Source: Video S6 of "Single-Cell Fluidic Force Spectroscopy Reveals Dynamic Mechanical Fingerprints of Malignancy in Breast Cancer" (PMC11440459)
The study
The authors compare the adhesion and mechanics of three MDA-MB-231 human breast cancer lines: parental (WT), connexin 43 silenced (shCx43) and connexin 43 overexpressed (Cx43D). Cells are tested either alone or while touching neighbours.

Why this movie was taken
It is the example of a Cx43D cell tested within a cluster, meaning it adheres to at least two neighbours. Cx43D cells carry a Dendra-2–Cx43 fusion, but this is bright-field imaging, so colour tints report no marker. Cells were seeded on plastic 24 h earlier and kept at 37 °C. A rectangular hollow FluidFM cantilever with an 8 µm aperture approaches the chosen cell at 1 µm/s, pauses 5 s on contact under suction (−600 to −800 mbar), then retracts; force is recorded separately. Single panel; no clock or scale bar is printed, and frame interval is not given.

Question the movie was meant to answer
How do the targeted cell and its neighbours behave when the cantilever contacts and pulls on that cell?

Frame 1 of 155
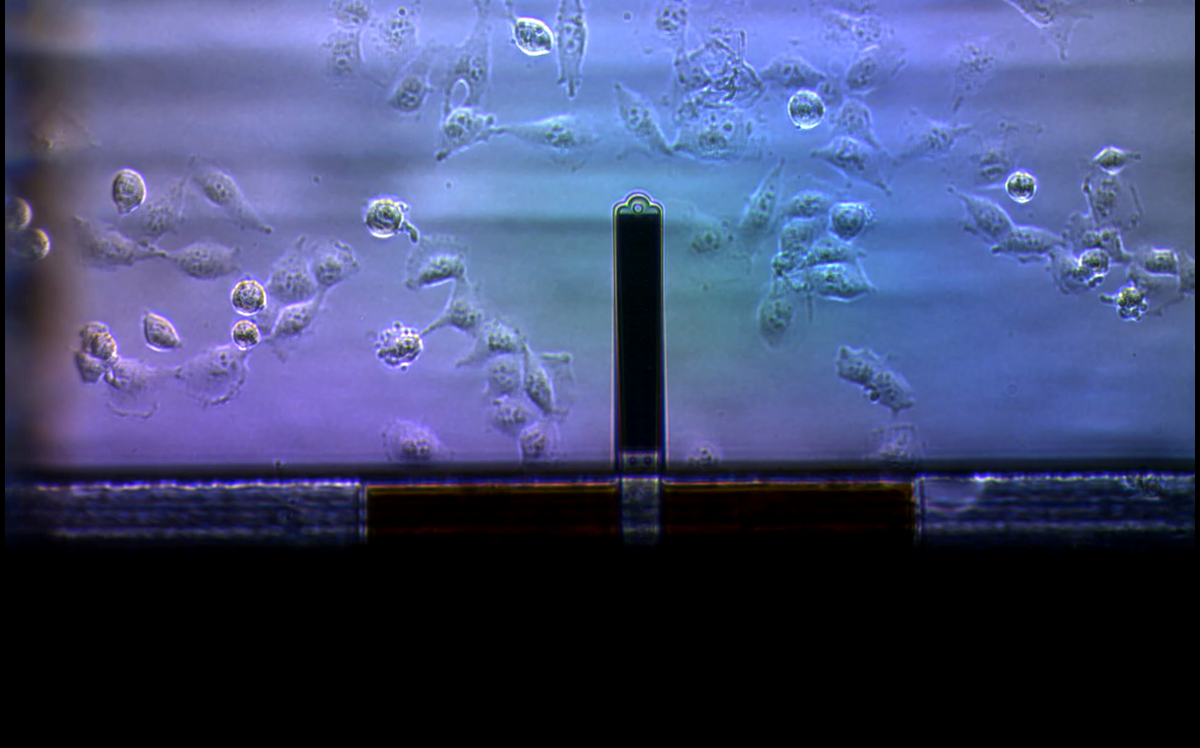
These MDA-MB-231 cells hold their places through two sets of attachments, and the cantilever is about to load both. Integrin adhesions anchor each cell to the plastic and connect to its actomyosin cortex, while contacts with neighbours can share the load sideways. This line is known to be mesenchymal, with little E-cadherin, so its cell-cell contacts are usually weak. Overexpressed connexin 43 could add to them, because connexons docked across two membranes form gap junctions and the Cx43 tail interacts with cytoskeletal partners. Bright field cannot show where Cx43 sits or whether channels are open. Suction will grip one cell's upper surface, and retraction will test whether substrate anchors, neighbour contacts or the cell body yields first.

For now the culture looks undisturbed by the probe, whose tip lies over a cell-free gap. Most cells are flat, with thin lamellae and tapered processes, as expected of well-anchored cells 24 h after seeding. Several form chains and small groups, including the curved file beside the cantilever, where processes bridge neighbouring bodies. A few round, refractile cells have little spread area; they may be mitotic or poorly attached. One knobbly cell, touched by a neighbour's process, is covered in blebs and is possibly dying.

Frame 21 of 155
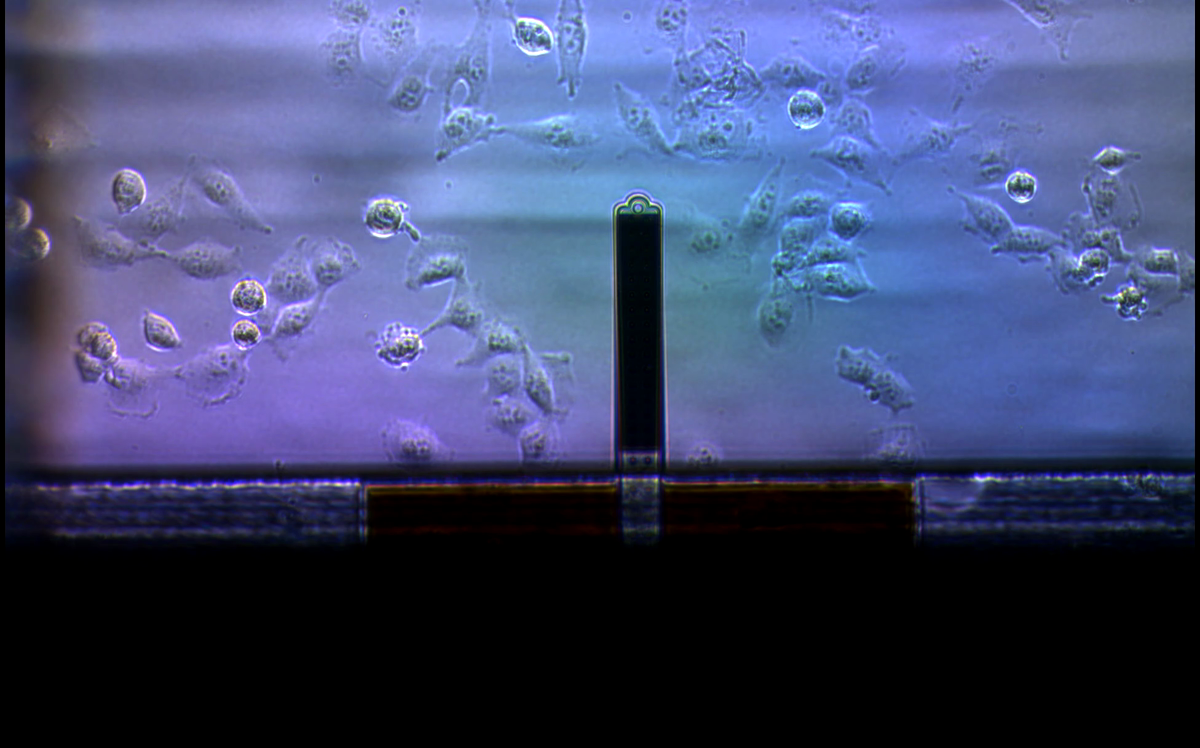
The cells are at rest, and their attachments have not yet been loaded by the probe. No spread cell body, lamella or bridging process shifts visibly over this interval, and the cantilever tip still lies over the cell-free gap. Crawling in these cells depends on actin-driven protrusion and adhesion turnover, which usually take minutes to move an edge visibly, so this stillness probably means that little time has passed rather than that the cells are inactive.

The knobbly cell is the exception. Its overall size is unchanged, but small blebs along its margin rearrange and one appears beside its lower edge. Blebs form where membrane lifts off the contractile cortex, so this cell is probably still generating cortical tension, whether stressed or dying. Blebs typically grow and retract within about a minute, which again suggests a short interval.

The round cells also stay in place, so they are probably at least loosely attached rather than floating. This gives a useful baseline: if a cell or its neighbours later move abruptly, the pull is a likelier cause than spontaneous migration.

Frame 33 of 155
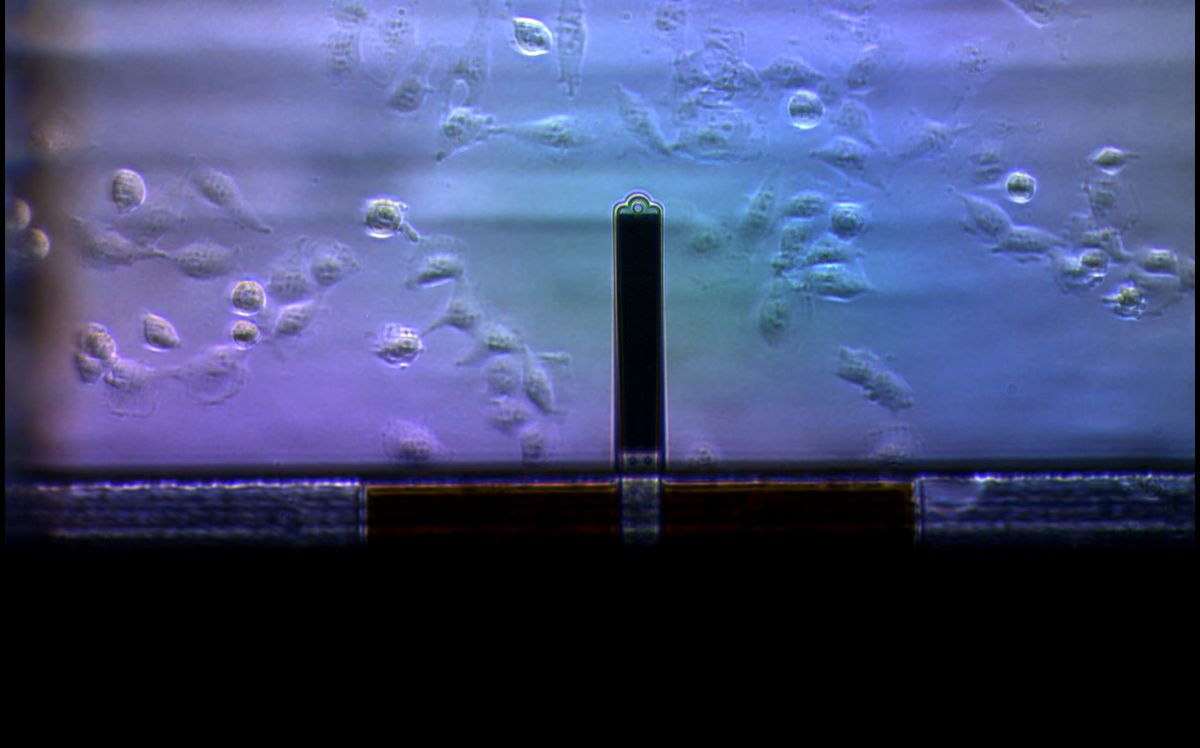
The cells remain at rest and unloaded, with every spread cell body, lamella and bridging process keeping its place until the last step. Then the plastic just begins to move: the round cells lose their bright rims and the spread cells lose detail, mostly along one direction and across the whole field at once. This is motion blur as the stage starts, not spreading, flattening or loss of viability. The cantilever tip is still over the cell-free gap, and no neighbour has been pulled.

One round cell near the upper cluster shows a band across its middle, and it has kept this band since the start. It could be a metaphase plate seen edge-on, which would favour mitotic rounding over poor attachment for that cell, though there is no DNA label to confirm it. In other adherent cells, mitosis remodels focal adhesions and stiffens the cortex, so such a cell would be a poor stand-in for the well-spread cells this experiment tests.

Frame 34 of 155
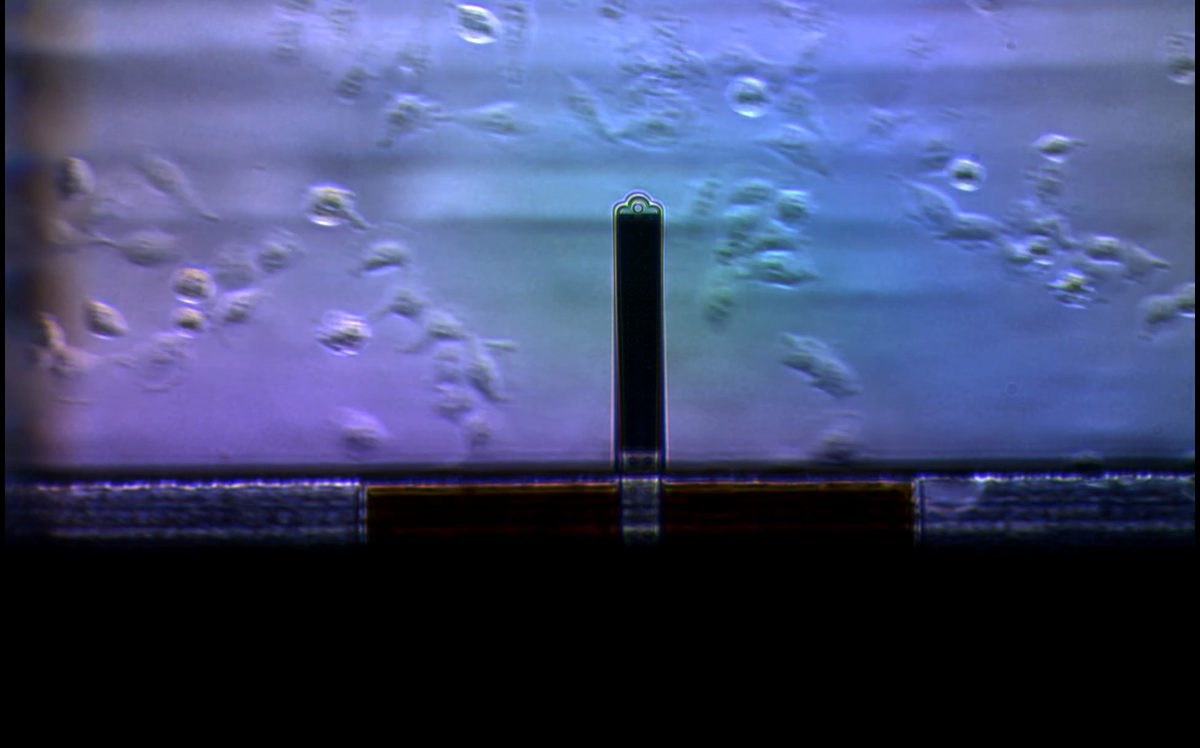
The cells are not crawling or being pulled here: the plastic they grip is being carried sideways under a stationary cantilever. Spread cells, round cells and bridging processes all shift together by about a cell length in one frame step, keeping their spacing. Such a uniform jump is far too fast for actin-driven migration, and a pull would move only the gripped cell and its neighbours. That refines my earlier baseline: the sign of pulling will be movement relative to the other cells, not abrupt movement alone.

The move also tests the round cells gently. Loose ones would probably lag or roll in the surrounding fluid, yet they keep pace with their spread neighbours, supporting at least weak attachment. The softer lamellae reflect motion blur, not retraction. A compact group of touching cells is now nearer the tip, probably because the operator is selecting a clustered target, but no cell has visibly been contacted.

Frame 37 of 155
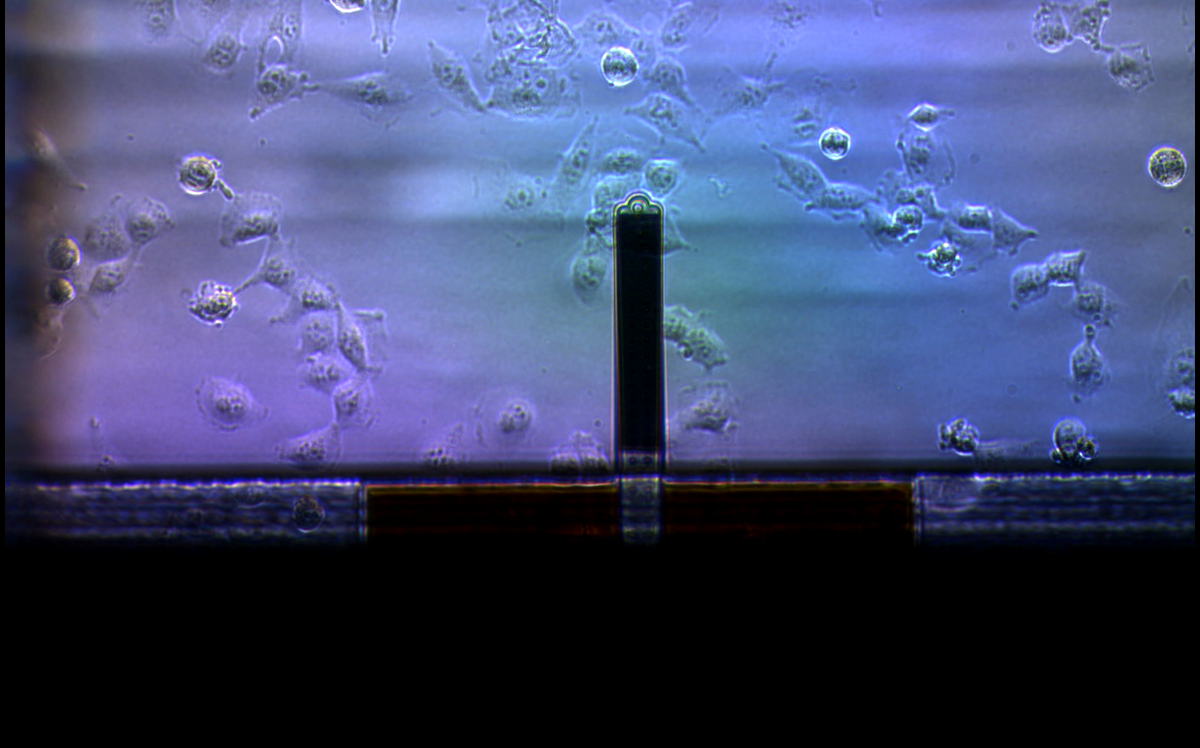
The plastic carries a cluster of touching cells beneath the cantilever tip, so a cell with several neighbours is now the target. Judging by the cluster's layout before the move, the aperture lies over a small granular cell wedged between a round cell, a spread cell on its far side and a tapered cell that now sits mostly under the cantilever. The whole population again travels together with its spacing kept, and the shift shrinks in the last step as the operator presumably homes in. No visible cell in the cluster moves relative to the others, so suction has probably not yet gripped one.

As the plastic stops, broad thin lamellae reappear around the granular cell bodies. They had blurred rather than retracted, since rebuilding them by actin polymerisation would take far longer. The thin process joining the knobbly cell to its neighbour is also intact. The uniform move would hardly have stretched it, so its survival shows the link persists but says little about its strength. Whether the cluster's contacts contain Cx43 junctions remains invisible here; only the pull can show whether they transmit load.

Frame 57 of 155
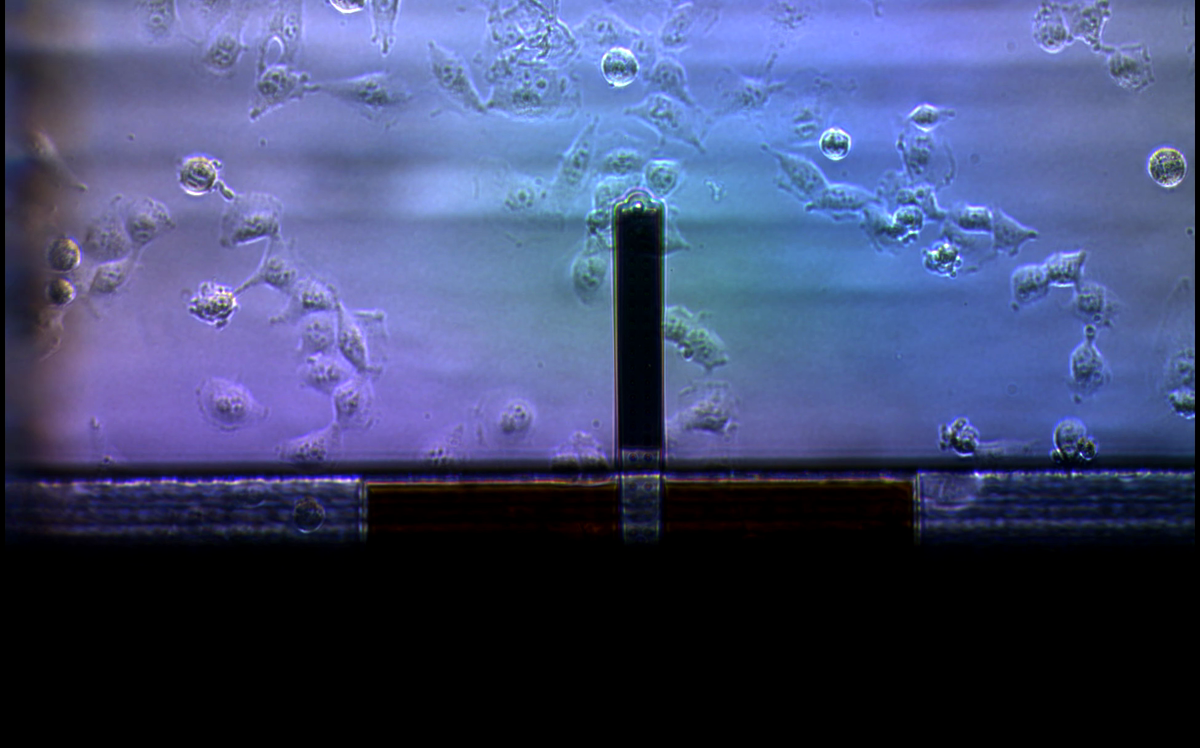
The cluster still shows no sign of load, although the probe is probably now coming down onto its target or already touching it. The aperture at the tip changes from a dark-centred ring to a compact bright spot early in the interval, then stays that way. This fits a change in the cantilever's height or tilt, but it cannot pinpoint contact or show that suction has sealed.

The visible neighbours keep their outlines and positions, and the lower cell stays linked to the group by thin processes. If contact has begun, the indentation is probably absorbed locally by the target's soft cortex and cytoplasm, with little sideways pull on its junctions. Suction would then hold membrane and underlying cortex against the opening, but the tip hides that region. So this interval does not yet test neighbour adhesion; that needs retraction.

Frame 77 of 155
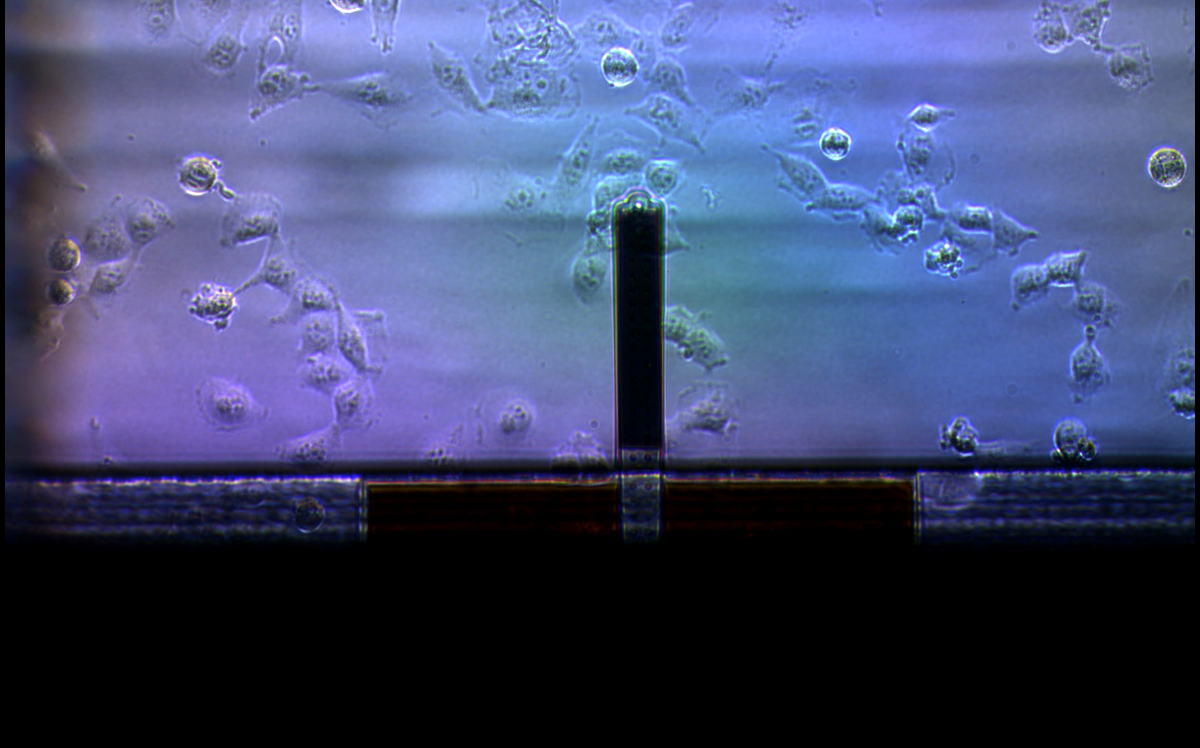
The targeted cell's neighbours hold their positions and outlines through this interval, so no pull strong enough to drag them has reached their junctions or substrate anchors. The cells bordering the tip keep their contours, the lower cell keeps its links to the group, and the aperture keeps the same compact bright look. The cantilever may still be descending, or the cell may already be in its hold under suction.

If it is held, its actin cortex and cytoplasm would probably be relaxing under the load as suction draws membrane against the opening, but the tip conceals this. The stillness also argues that any suction is acting locally: a leaky seal drawing in a lot of medium might be expected to tug at nearby thin processes, and none moves. It does not show how strong the neighbour contacts are, since they have not visibly been stretched.

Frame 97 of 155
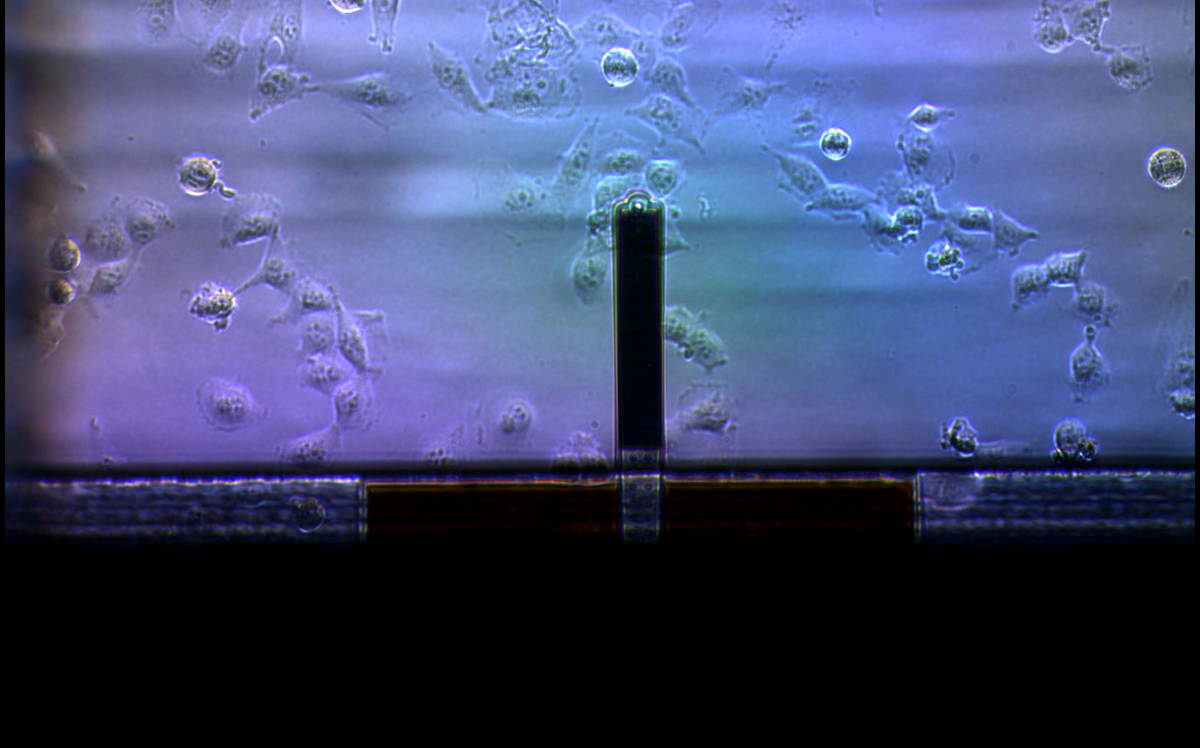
The first local change appears beside the probe. A small process on the far side of the targeted cell, a thin crescent when the tip settled, swells into a rounded, refractile knob and is then stable by the end of the interval. It probably belongs to the target's margin. If the probe is pressing on the cell or aspirating it, raised cytoplasmic pressure could inflate a bleb there; alternatively, the process may have let go of the plastic and rounded up. Spontaneous blebbing is also possible, since the distant knobbly cell blebs without being touched.

The neighbours do not share this change. The lower neighbour keeps its shape, the cells beyond the tip keep their borders, and the tapered cell emerging beside the cantilever neither stretches nor recoils. The aperture keeps its compact bright look, consistent with the probe still resting on or near the cell. The bright spot cannot show that suction has sealed, and with no sideways pull visible, the neighbours' quiet cannot yet be read as either weak coupling or firm anchorage.

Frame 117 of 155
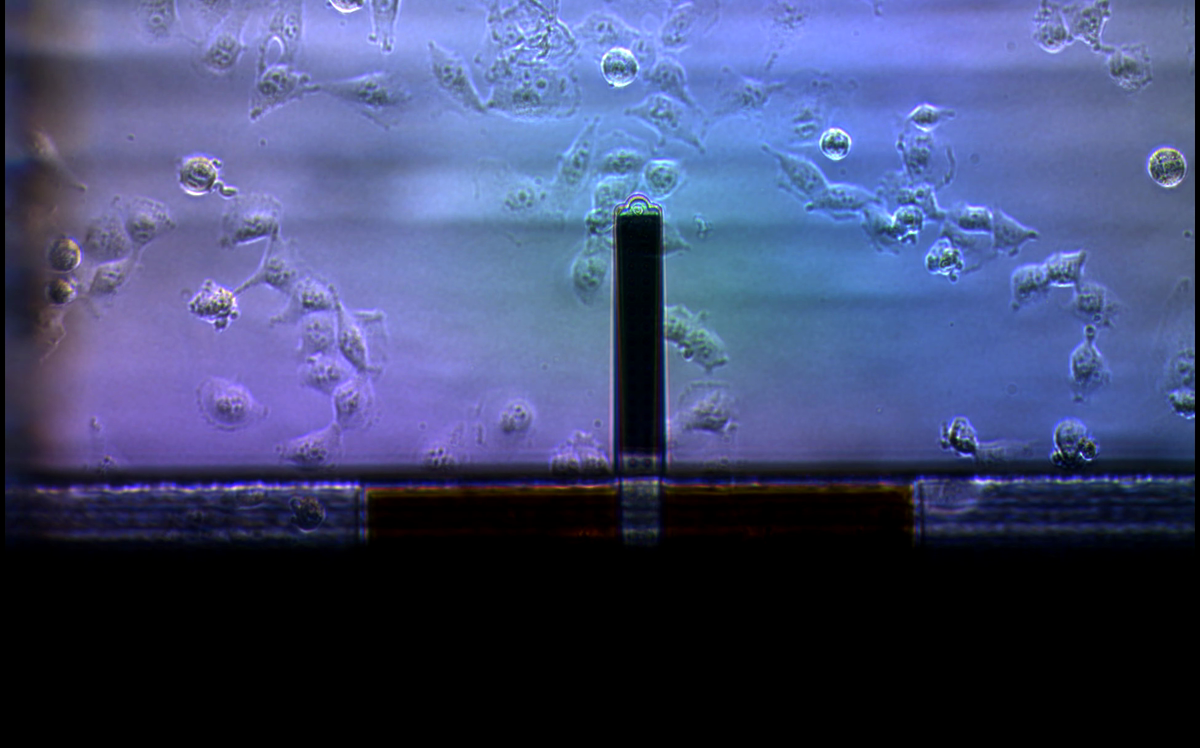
The probe now lifts, and the target's margin moves with it. The rounded knob beside the tip, in place until about frame 100, is drawn in toward the cantilever and has disappeared under it by about 109. Its near-stationary neighbours make a stage move unlikely, so the target is probably held and its edge is peeling off the plastic. In the same period the aperture changes from a bright spot to a granular ring and the cantilever slides back along its axis, as expected if its tip is rising.

A neighbouring link also responds briefly. A thin strand running from the granular junction above the lower neighbour to the cells beneath the probe straightens and stands out at 98–101, then slackens in one frame step, while another strand swings up toward the tip. This fits a contact or shared substrate attachment that took tension and suddenly gave way, although the break itself is hidden.

The neighbours' bodies scarcely move: the lower and tapered cells stay within about 1% of a cell length. Their anchors evidently absorb whatever reaches them. A separate refractile body, which has been drifting in from outside the cluster, moves faster during the lift, as loose material in stirred medium would.

